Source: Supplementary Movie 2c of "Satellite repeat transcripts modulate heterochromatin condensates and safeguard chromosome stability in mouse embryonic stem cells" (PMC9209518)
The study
The authors label, film and perturb chromocenters, the nuclear bodies where constitutive heterochromatin from different chromosomes clusters, and ask whether RNA transcribed from major satellite repeats affects their physical properties and organisation.

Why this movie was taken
It is part of the basic description of chromocenters, with no RNA depletion mentioned. A representative live E14 mouse embryonic stem cell carries doxycycline-induced TALE-MSR-mClover (green), a fluorescent protein that binds major satellite DNA and so marks chromocenters. This is a single panel of raw, unsegmented signal. Methods describe spinning-disk confocal z-stacks (0.5 µm steps), shown as maximum projections. The view changes magnification: the scale bar is 3 µm in the first frame and 1 µm in the last. The legend gives one image every 2 min for 60 frames (2 h), but the printed clock runs from about 0.6 to 39 s, so real timing is uncertain; the file has more frames than stated timepoints.

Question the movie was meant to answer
How do the position, shape and number of chromocenters behave over time in a living stem cell?

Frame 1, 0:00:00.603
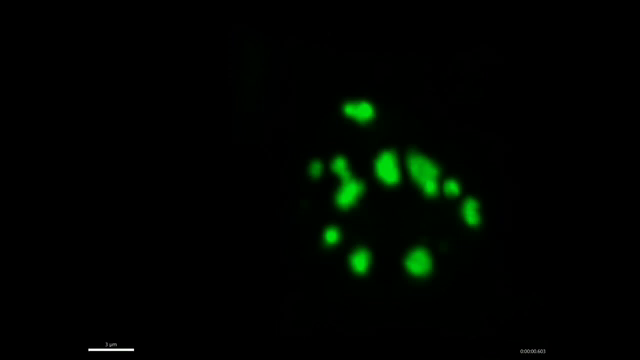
This mouse embryonic stem cell is in interphase, with its pericentromeric heterochromatin gathered into about ten separate chromocenters. TALE-MSR-mClover binds major satellite DNA, so the signal reports where those repeats sit and leaves the rest of the nucleus dark. Mouse chromosomes carry their centromeres near one end, flanked by major satellite arrays. With roughly 40 chromosomes and so few bodies, most chromocenters must pool satellites from several chromosomes. Known from other work, H3K9 methylation, HP1 proteins and satellite RNA help organise this compartment, while each array stays tethered to its own chromosome arm.

The chromocenters differ in size, from about 1 µm to more than 2 µm long, probably reflecting different numbers of clustered arrays. They are spread over some 11 µm, as expected across a stem cell nucleus. Several are not simple spheres: one is bilobed, one is a dumbbell joined by a thinner neck, and one is elongated with a denser-looking end. These could be chromocenters fusing, separating, or stably held together by chromatin; a maximum projection could also overlay bodies at different depths.

A single frame cannot tell these apart. The movie tests, without perturbation, whether chromocenters keep their shape, position and number, or flow and merge as liquid droplets would.

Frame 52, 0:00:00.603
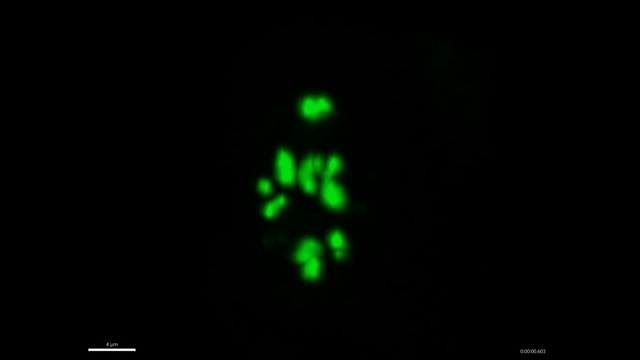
No biological time passes here: the clock stays at 0.603 s while the nucleus is turned in three dimensions, so the apparent crossings and mergers are not chromocenter movements. What the rotation shows is how the satellite DNA is arranged in depth. Chromocenters that looked well spaced cross and overlap, while a small one emerges from behind a larger neighbour in the lower nucleus, raising the count to at least eleven.

The dumbbell still has its two lobes and neck from the new angle, so the link is probably real rather than an overlay. The bilobed body at the top looks round end-on, then shows two lobes again, which suits paired satellite clusters that have not rounded into one sphere. The touching pair at the bottom was separate before, so it is overlap, not fusion.

The earlier reading of a flat maximum projection needs correcting, since this is a rotated volume. Fusion, stability and material state remain untested.

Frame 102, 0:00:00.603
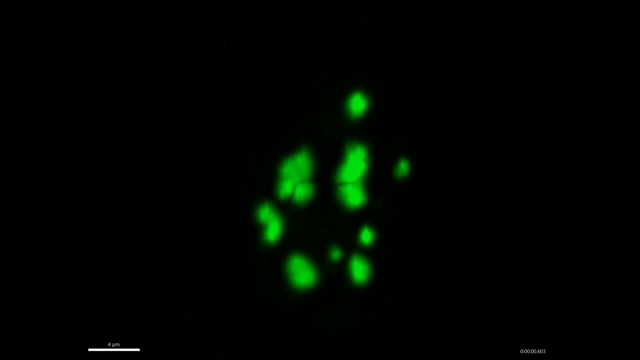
The cell's chromocenters still do not move through time: the clock holds at 0.603 s while the nucleus keeps turning, so nothing here is fusion or splitting. The rotation again resolves about eleven bodies, and the touching pair at the bottom parts cleanly, confirming overlap. The dumbbell keeps its narrow neck through several angles before a larger chromocenter crosses its upper lobe, strengthening the case that the two lobes are physically linked. Whether the neck is a stable chromatin bridge or a snapshot of joining or parting remains open.

The chromocenters occupy a flattened volume: their spread is about half as wide as it is tall at the start of this turn and about as wide as tall when seen broadside, consistent with a flattened nucleus, although the stack's poorer axial resolution makes depth uncertain. From the broad side they surround an unlabelled centre. That gap could hold a nucleolus, since mouse chromocenters often lie beside nucleoli, but no marker here shows it.

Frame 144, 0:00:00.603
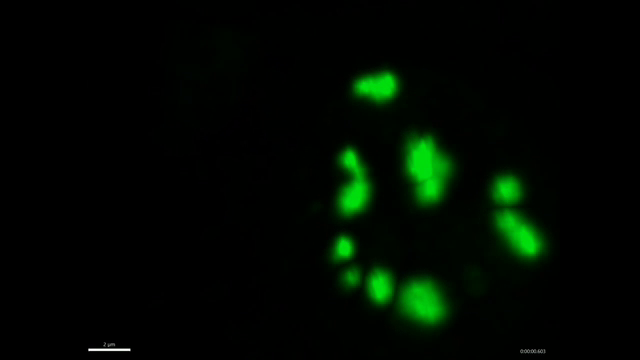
The stem cell's chromocenters are still being viewed at one instant, with the clock fixed at 0.603 s, so this interval adds spatial evidence but no dynamics. The turn and closer view expose the dumbbell clearly. A curved neck, perhaps 0.5 µm wide, runs between its unequal lobes, making continuous satellite chromatin the likeliest reading, although two arrays closer than the resolution limit could look the same.

The lower medium and large chromocenters cross and then part, so they are separate bodies. The compact and broad central chromocenters now overlap. The smallest upper body passes close beside the dumbbell's upper lobe and then drops out of sight there, so the dumbbell is probably covering it. The top body, round end-on, is tapered side-on. Such irregular shapes could reflect incompletely rounded clusters or constraint by attached chromosome arms; shape alone cannot settle their material state.

The chromocenters again surround an unlabelled interior, consistent with perinucleolar or peripheral anchoring, neither of which is marked.

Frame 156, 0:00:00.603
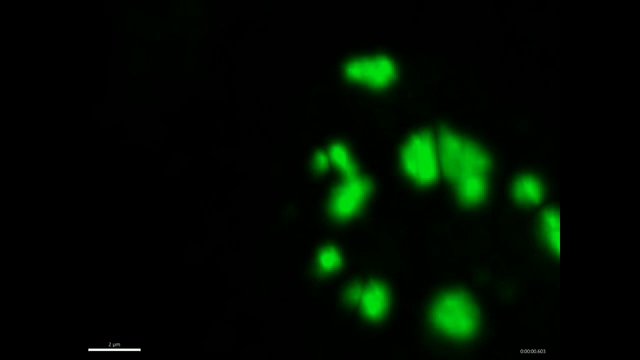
The cell's chromocenters are still held at a single instant, with the clock fixed at 0.603 s, so the turning, enlarging view separates satellite clusters without showing them divide. The overlapping central mass resolves into a compact chromocenter beside a broader, dimmer one with a dense lower lobe. They shift apart as the view turns, so they probably lie at different depths. The sharp dark seam between them may be partly rendering, so it does not measure a real gap. The broader body could be one uneven cluster of arrays or two overlapping ones, leaving the count at about eleven or twelve.

The small chromocenter re-emerges on the other side of the dumbbell's upper lobe, as expected if the dumbbell had been covering it. The dumbbell's neck remains continuous, again favouring linked satellite chromatin. The elongated chromocenter is only leaving the field of view, not disappearing.

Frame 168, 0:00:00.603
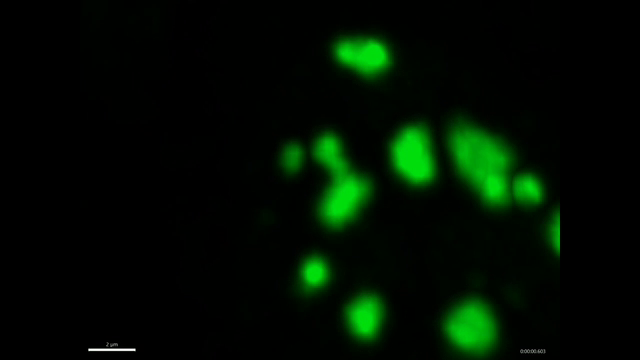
The cell's satellite clusters remain at one instant, with the clock still at 0.603 s, so the changing gaps come from the turning view and the chromocenters themselves do not move. The compact central chromocenter is now clearly separate from its broader neighbour. That neighbour keeps its dim body and dense lower lobe together as the angle changes, which favours one cluster of unevenly packed satellite arrays, although two closely apposed arrays are still possible. The fine dark line inside the compact chromocenter vanishes abruptly, so it was probably rendering, not an internal chromatin boundary.

The small chromocenter parts fully from the dumbbell's upper lobe and so is a separate body, whereas the dumbbell's neck persists, again consistent with continuous satellite chromatin. A faint body beside the lower medium chromocenter slips out of sight, probably behind or in front of it; this is not fusion. About eleven chromocenters remains the best count.

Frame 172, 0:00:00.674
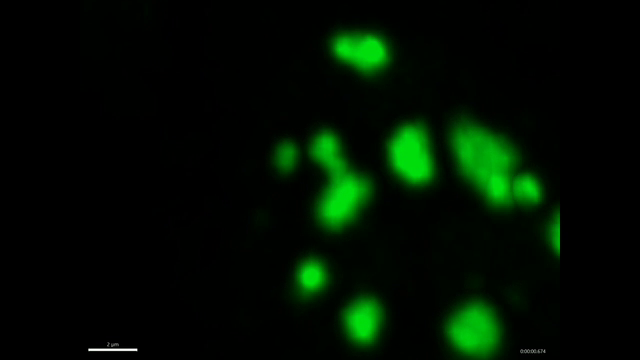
The cell's chromocenters keep their number and shapes as the clock advances for the first time, from 0.603 to 0.674 s, with no joining, splitting or independent movement visible. The dumbbell keeps its neck, the top body stays bilobed, and the broad chromocenter still has its dense lower lobe. The small chromocenter moving away from the dumbbell and the one closing on that dense lobe both began shifting while the clock was still fixed, so turning and enlargement of the view explain them without any chromatin movement.

This is not yet evidence of stability. The clock has advanced far less than one average interval for 60 images spread over roughly 39 s, so it may be interpolated and this may still be the first image. Even if it is new, satellite arrays tethered to chromosome arms would probably show little displacement over a short step. Whether the bilobed bodies relax into spheres, as freely flowing droplets would, remains to be seen.

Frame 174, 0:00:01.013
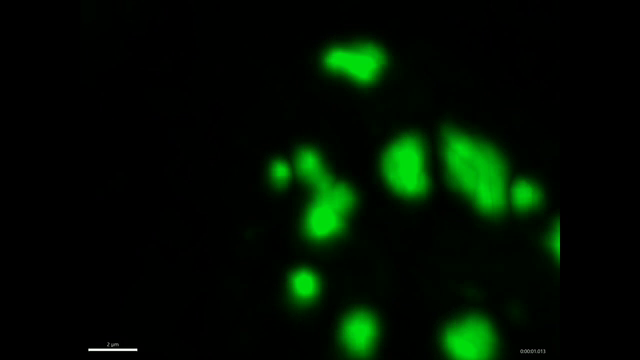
The nucleus now shows its first clear change in time: its chromocenters shift together by roughly 0.5 µm in one step, while the view had been steady just before. Shared displacement fits movement or slight rotation of the whole nucleus, or stage drift, rather than each satellite cluster moving independently.

Beyond that shift, the whole dumbbell, both lobes alike, moves about another 0.4 µm toward its small neighbour, though a gap remains. Its neck persists and its lobes stay as far apart as before, but the lower lobe now looks like a dense round part with a dimmer shoulder. The broad chromocenter loses its distinct dense lower lobe and shows streaky signal instead, weakening my idea of a fixed packing difference. These changes could reflect local chromatin rearrangement, but nuclear tilt could also expose different faces.

No chromocenter visibly fuses or splits. They keep roughly the same neighbours, as chromosome tethering would predict, and stay irregular. If the legend's 2 min interval applies, these are modest fluctuations, and one step cannot exclude slow rounding.

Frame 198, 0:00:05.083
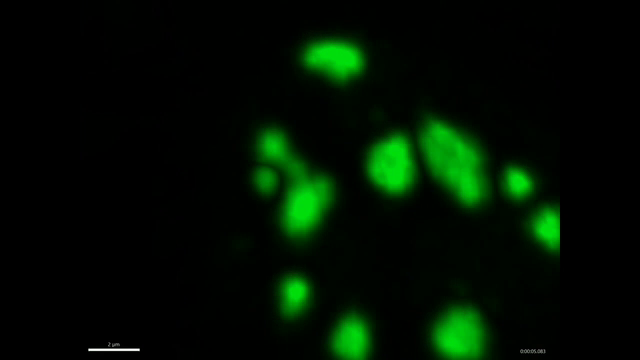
The stem cell's satellite clusters now move relative to one another while keeping their number and neighbourhood. The dumbbell's upper lobe sweeps past its small neighbour, which ends below the lobe instead of beside it, about half of the swing coming in the last step; the two stay roughly 1 to 1.3 µm apart. The compact and broad chromocenters draw about 0.3 µm closer, while the small body by the broad one backs off. Nuclear rolling or view tilt could cause some of this, but opposite gap changes favour local chromatin motion. Top-to-bottom spacing holds near 9.3 µm, as expected if tethered arrays jiggle within confined territories.

The dumbbell is also beginning to stretch: its lobes end about a fifth farther apart, beyond the slight enlargement of the view, and the neck becomes longer and fainter without breaking. Contact does not become fusion: a seam persists between the close pair. The top body is now bean-shaped, not spherical. Four new images cover this interval, about 8 min by the legend's spacing, which argues against rapid liquid-like rounding but not slow relaxation. The broad chromocenter's dense lower end is partly visible again, so its earlier loss was temporary.

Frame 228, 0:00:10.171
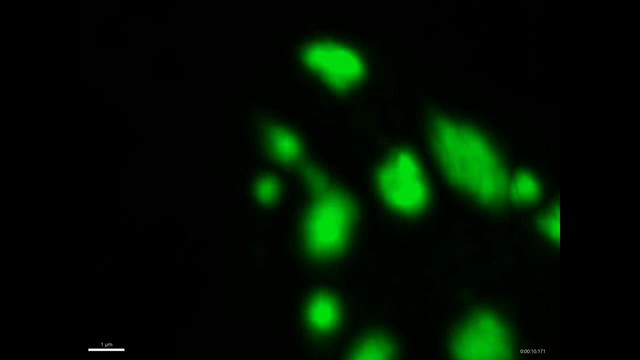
The stem cell's dumbbell chromocenter is being stretched further while staying joined: its lobes end about a third farther apart, with partial recoil along the way, and the neck lengthens and dims. The rest of the nucleus spreads far less, so enlargement alone cannot explain this, though tilt could contribute. Probably satellite chromatin is being drawn out as the lobes move with different chromosome territories. A liquid bridge should instead shorten and pull the lobes together, but incomplete separation remains possible.

Proximity elsewhere is reversible. The compact chromocenter draws back from the broad one, whose other end comes up against its small neighbour, with a thin seam left and no fusion. The top body becomes more wedge-shaped but does not round up, and no visible chromocenter splits.

The scale bar's label drops from 2 to 1 µm while its length shrinks only by a third, so the labels are rounded and micrometre values are approximate; relative distances are safer. Five new images fall in this interval, roughly 10 min by the legend's timing.

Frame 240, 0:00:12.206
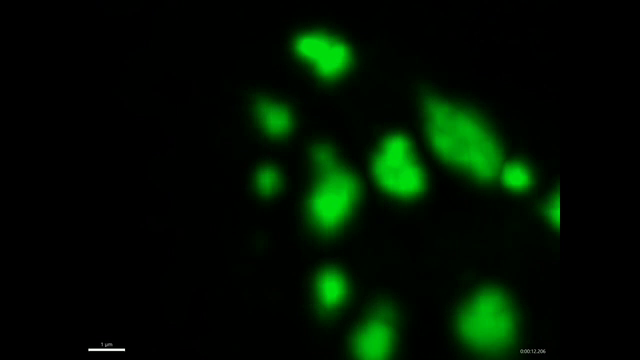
The dumbbell chromocenter now appears to separate, the movie's first visible split. Its neck still reaches the upper lobe at 10.849 s, then a gap opens at the upper-lobe end in a single step, by 11.188 s, and stays open. The neck remnant stays with the lower lobe, shortening into a blunt stub, while the upper lobe moves away from both that lobe and its small neighbour. Probably satellite arrays tethered to different chromosomes were pulled apart until their link thinned beyond detection; a faint thread or a tilt in depth cannot be excluded. Stretching was therefore a prelude to separation, which weakens my idea of a stable bridge. The stub has not fully merged into its lobe, fitting a viscous or elastic body rather than a very fluid one.

The compact chromocenter seems to gain a dense round subdomain, but it appears when the same image is redrawn at 10.8 s, without any chromocenter moving, so it is not evidence that packing changed. The top body regains its notch. The broad chromocenter and its small neighbour remain in apparent contact, but each keeps its own outline, so fusion is not shown. Only two new images fall here, roughly 4 min by the legend's timing.

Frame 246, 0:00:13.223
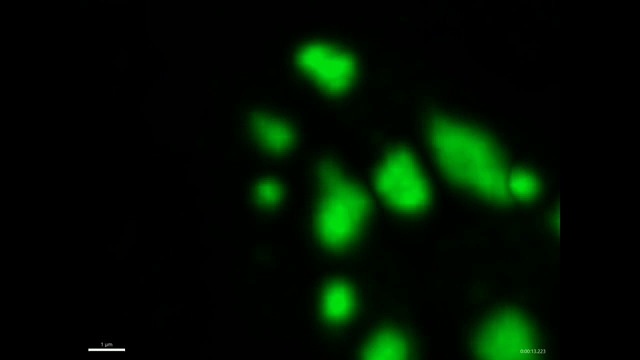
The stem cell's chromocenters move in one abrupt step after holding still, mostly together by about 0.4 µm on the displayed scale, so movement of the whole nucleus or drift explains most of it. The split holds: the dumbbell's former upper lobe stays detached and moves slightly farther off, while the neck stub still projects from the lower lobe. Failure to rejoin supports real separation, and the lasting stub suggests slow relaxation, probably because its satellite arrays are tethered.

The lower lobe also pushes a shoulder toward the compact chromocenter, nearly closing the gap without fusing. The compact body loses its upper knob and becomes a smoother oval, so some rounding is possible, though tilt could hide the knob. The broad chromocenter and its small neighbour press together or overlap in depth, with an outline still between them.

The images change once per whole second of the clock, so this interval holds a single new image, 2 min by the legend's spacing.

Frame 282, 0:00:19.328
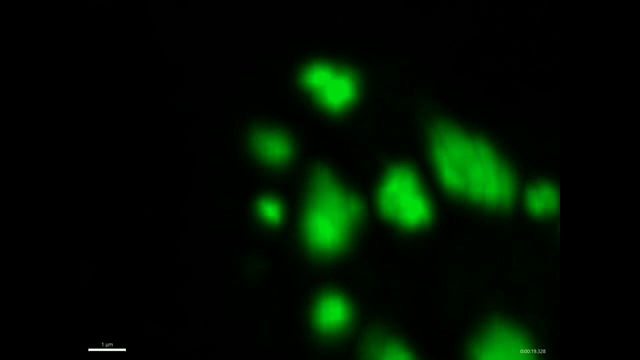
The stem cell's chromocenters part from their neighbours and change shape without fusing. The small chromocenter pressed against the broad one stays in contact at first, then gradually backs away until a clear dark gap opens, so that contact was a reversible encounter between separate bodies. The dumbbell's former lower lobe likewise withdraws from the compact chromocenter, keeping only a dim shoulder on that side. Satellite arrays tethered to different chromosome arms would probably meet and part like this.

The split lobes have not rejoined, although they end about a tenth closer together, and both are partly relaxing. The upper one loses its pointed tail and becomes a rounder oval, while the neck stub on the lower one broadens into a tapered cone. This suggests slow, viscous or elastic retraction, although nuclear tilt could contribute.

The top body argues against simple rounding: it becomes a smooth oval, then a wedge, and ends clearly bilobed again. Its two satellite clusters probably stay distinct, so its smooth phase was not lasting coalescence.

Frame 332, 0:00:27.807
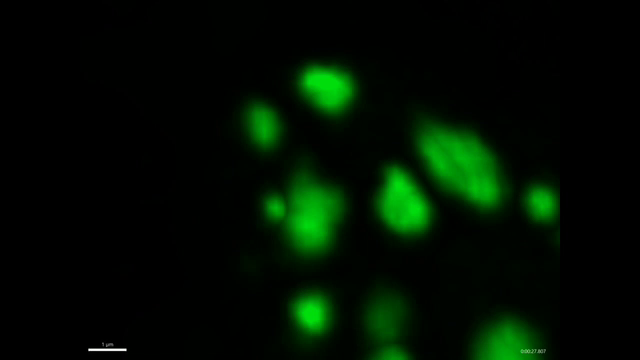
The stem cell's chromocenters keep changing partners without fusing. The dumbbell's former lower lobe drifts away from the compact chromocenter and closes gradually on the small satellite body on its other side, ending against it with a thin seam. Meanwhile the detached upper lobe lengthens into an oval and ends farther from both, undoing its slight earlier approach to the lower lobe. This renewed retreat strengthens the case for a real split, and suggests that each satellite cluster follows its own chromosome territory.

The lower lobe becomes broader and more even: its dense core softens and its shoulder widens, while a faint taper remains where the neck was. Its satellite chromatin is probably relaxing slowly, although nuclear tilt could contribute. The compact chromocenter regains a pointed upper end, and the top body largely loses its notch, so neither shows steady rounding.

A dim chromocenter now shows beside the lower medium one, seamed to a brighter neighbour. It may be the faint body that slipped from view earlier; emergence from another depth or the field edge is likelier than a new split. The gap beside the broad chromocenter has widened further.

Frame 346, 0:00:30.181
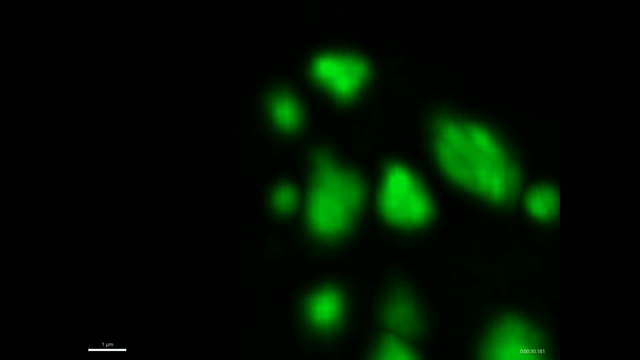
The stem cell's chromocenters swap contacts again without fusing. The dumbbell's former lower lobe and the small body beside it keep a thin seam through two steps, then part in the last one, leaving a clear gap. The small body looks flattened while touching and rounder, dimmer once free, so it may have moved in depth. The lobe shifts back toward the compact chromocenter, while at the far side the broad chromocenter closes on the small neighbour it had left. Most bodies also shift together, so whole-nucleus movement contributes, but the compact one barely moves. Opposite gap changes again fit satellite clusters jostling within tethered territories.

The split persists: the upper lobe stays about as far from the lower one as before. The lower lobe's old neck taper becomes more distinct, not less, weakening my reading of steady relaxation. The top body regains its notch and becomes triangular, so shape change remains reversible, without progressive rounding, although tilt could contribute.

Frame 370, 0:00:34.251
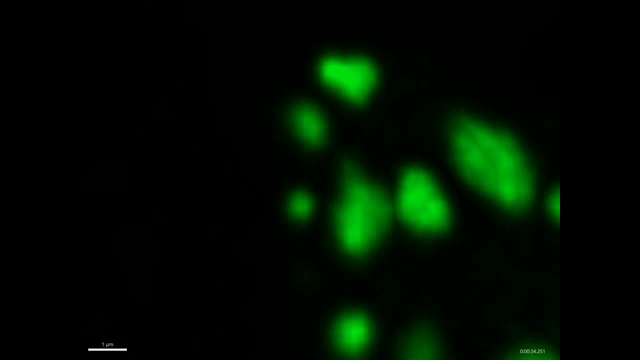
The dumbbell's former lower lobe has traded one neighbour for another: its shoulder moves up against the compact chromocenter early on and stays there with a seam, while the gap to the small body it recently touched widens steadily. Contact again fails to become fusion, as expected if these satellite arrays meet while still tethered to separate chromosome arms. Nuclear drift carries most bodies the same way, but the lower bodies move farther than the top one, so nuclear deformation or tilt probably adds to local motion.

The split holds, with the two former lobes about as far apart as before. Yet the lower lobe narrows, its bright core shifts to the end away from the old neck, and the taper sharpens into a thin point. This counts further against my earlier reading of slow relaxation; the taper is probably held by attached chromatin, although tilt could expose it. The top body's notch deepens again. The detached upper lobe swings close to it midway, near 32 s, without merging, then backs most of the way off. The compact body shows shifting internal bright patches, which rendering may exaggerate, so shapes still fluctuate without steady rounding.

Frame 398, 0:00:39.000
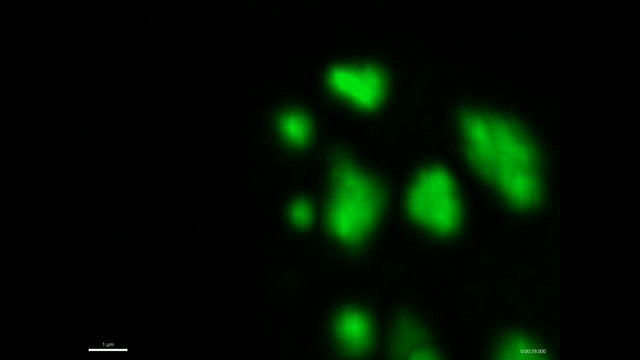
The stem cell's chromocenters part and re-pair once more without fusing. The dumbbell's former lower lobe leaves the compact chromocenter early on, and the gap widens as the lobe nears the small body on its other side. The two come closest at about 37 to 38 s, still with a dim seam between them, and end slightly farther apart. The compact, broad and top bodies shift together one way while both former lobes move the other. Nuclear rotation could contribute, but this fits chromosome territories dragging tethered satellite arrays in different directions.

The split holds to the end. The upper lobe backs away from the top body and becomes rounder and brighter, perhaps turning end-on. The lower lobe's taper persists although its bright core evens out for a while, so it is probably held by attached chromatin. The broad body's small neighbour only leaves the field.

Over the whole movie, chromocenters keep roughly their neighbourhood and number: one apparent split, repeated contacts, and no clear fusion. Shapes fluctuate without steady rounding, which suggests a viscoelastic, chromosome-tethered compartment more than free liquid droplets, although shape and motion alone cannot establish material state.

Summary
In this mouse stem cell, TALE-MSR-mClover marks major satellite DNA gathered into about eleven chromocenters. Because there are fewer bodies than chromosomes, most probably pool arrays from several chromosomes while each array stays tethered to its own arm. At clock 0.603 s the volume is only turned and enlarged, which reveals a dumbbell with a continuous neck and a bilobed top body.

Once time advances, one new image per clock second, chromocenters jostle within a lasting neighbourhood, partly carried by nuclear movement or drift. By 5.083 s the dumbbell's upper lobe has swept past a small body and its neck is already lengthening. By 10.171 s the lobes are roughly two-thirds farther apart than at first and the neck is less than half as bright. It separates between 10.849 and 11.188 s, leaving the upper lobe detached and a taper on the lower one to 39.000 s. Elsewhere bodies touch and part: the broad one with its small neighbour from about 9 to 16 s, and the lower lobe with the small body (about 27 to 29 s) and then the compact chromocenter (about 31 to 35 s). None clearly fuses. Shapes fluctuate without steady rounding, which fits a tethered, probably viscoelastic compartment; in mouse fibroblasts, too, heterochromatin foci lack a separated liquid HP1 pool (PMC7163299).

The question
The movie answers this partly. Position: chromocenters make local movements but largely keep their neighbours (compare 5.083, 19.328 and 39.000 s). Shape: outlines change reversibly; the top body is bean-shaped at 5.083 s, bilobed at 19.328 s and triangular at 39.000 s. Number: nearly constant, with one apparent split, joined at 10.171 s and separate at 12.206 s. The paper's legend speaks of cleavage and coalescence; the cleavage is visible, but the closest thing to coalescence here is reversible contact.

Limits are one cell, bodies leaving the field, possible tilt, a scale bar with rounded labels and uncertain timing. The clock counts 40 images, not the legend's 60, so at 2 min each the film covers about 78 min. If so, rapid coalescence is unlikely here, but material state and the role of satellite RNA are untested.

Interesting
1. The dumbbell's neck thins over about ten images and parts near the upper lobe, and its taper persists. Satellite arrays may be pulled apart by different chromosomes. The separation is fairly sure, the mechanism a guess. Test: label individual chromosomes, image at super-resolution, and cut necks by laser to look for recoil.

2. Chromocenters touch repeatedly, for up to about eight images, yet part again. Tethering or intervening chromatin could block fusion. The lack of lasting fusion is fairly sure; true contact is less so, because axial resolution is limited and similar seams appear where bodies merely overlap in the turning view. Test: track many cells in 3D, label surrounding chromatin and perturb nuclear actin or chromatin compaction.

3. The broad chromocenter is mostly dimmer than its compact neighbour, and its dense end comes and goes, while the top body's notch returns repeatedly. Arrays may keep distinct subdomains with different packing. Confidence is low, because depth, tilt and rendering also alter brightness: the compact body gains a bright disc when a single image is redrawn at 10.8 s. Test: quantify unprojected stacks with a DNA dye, and photoactivate part of one body to follow mixing.

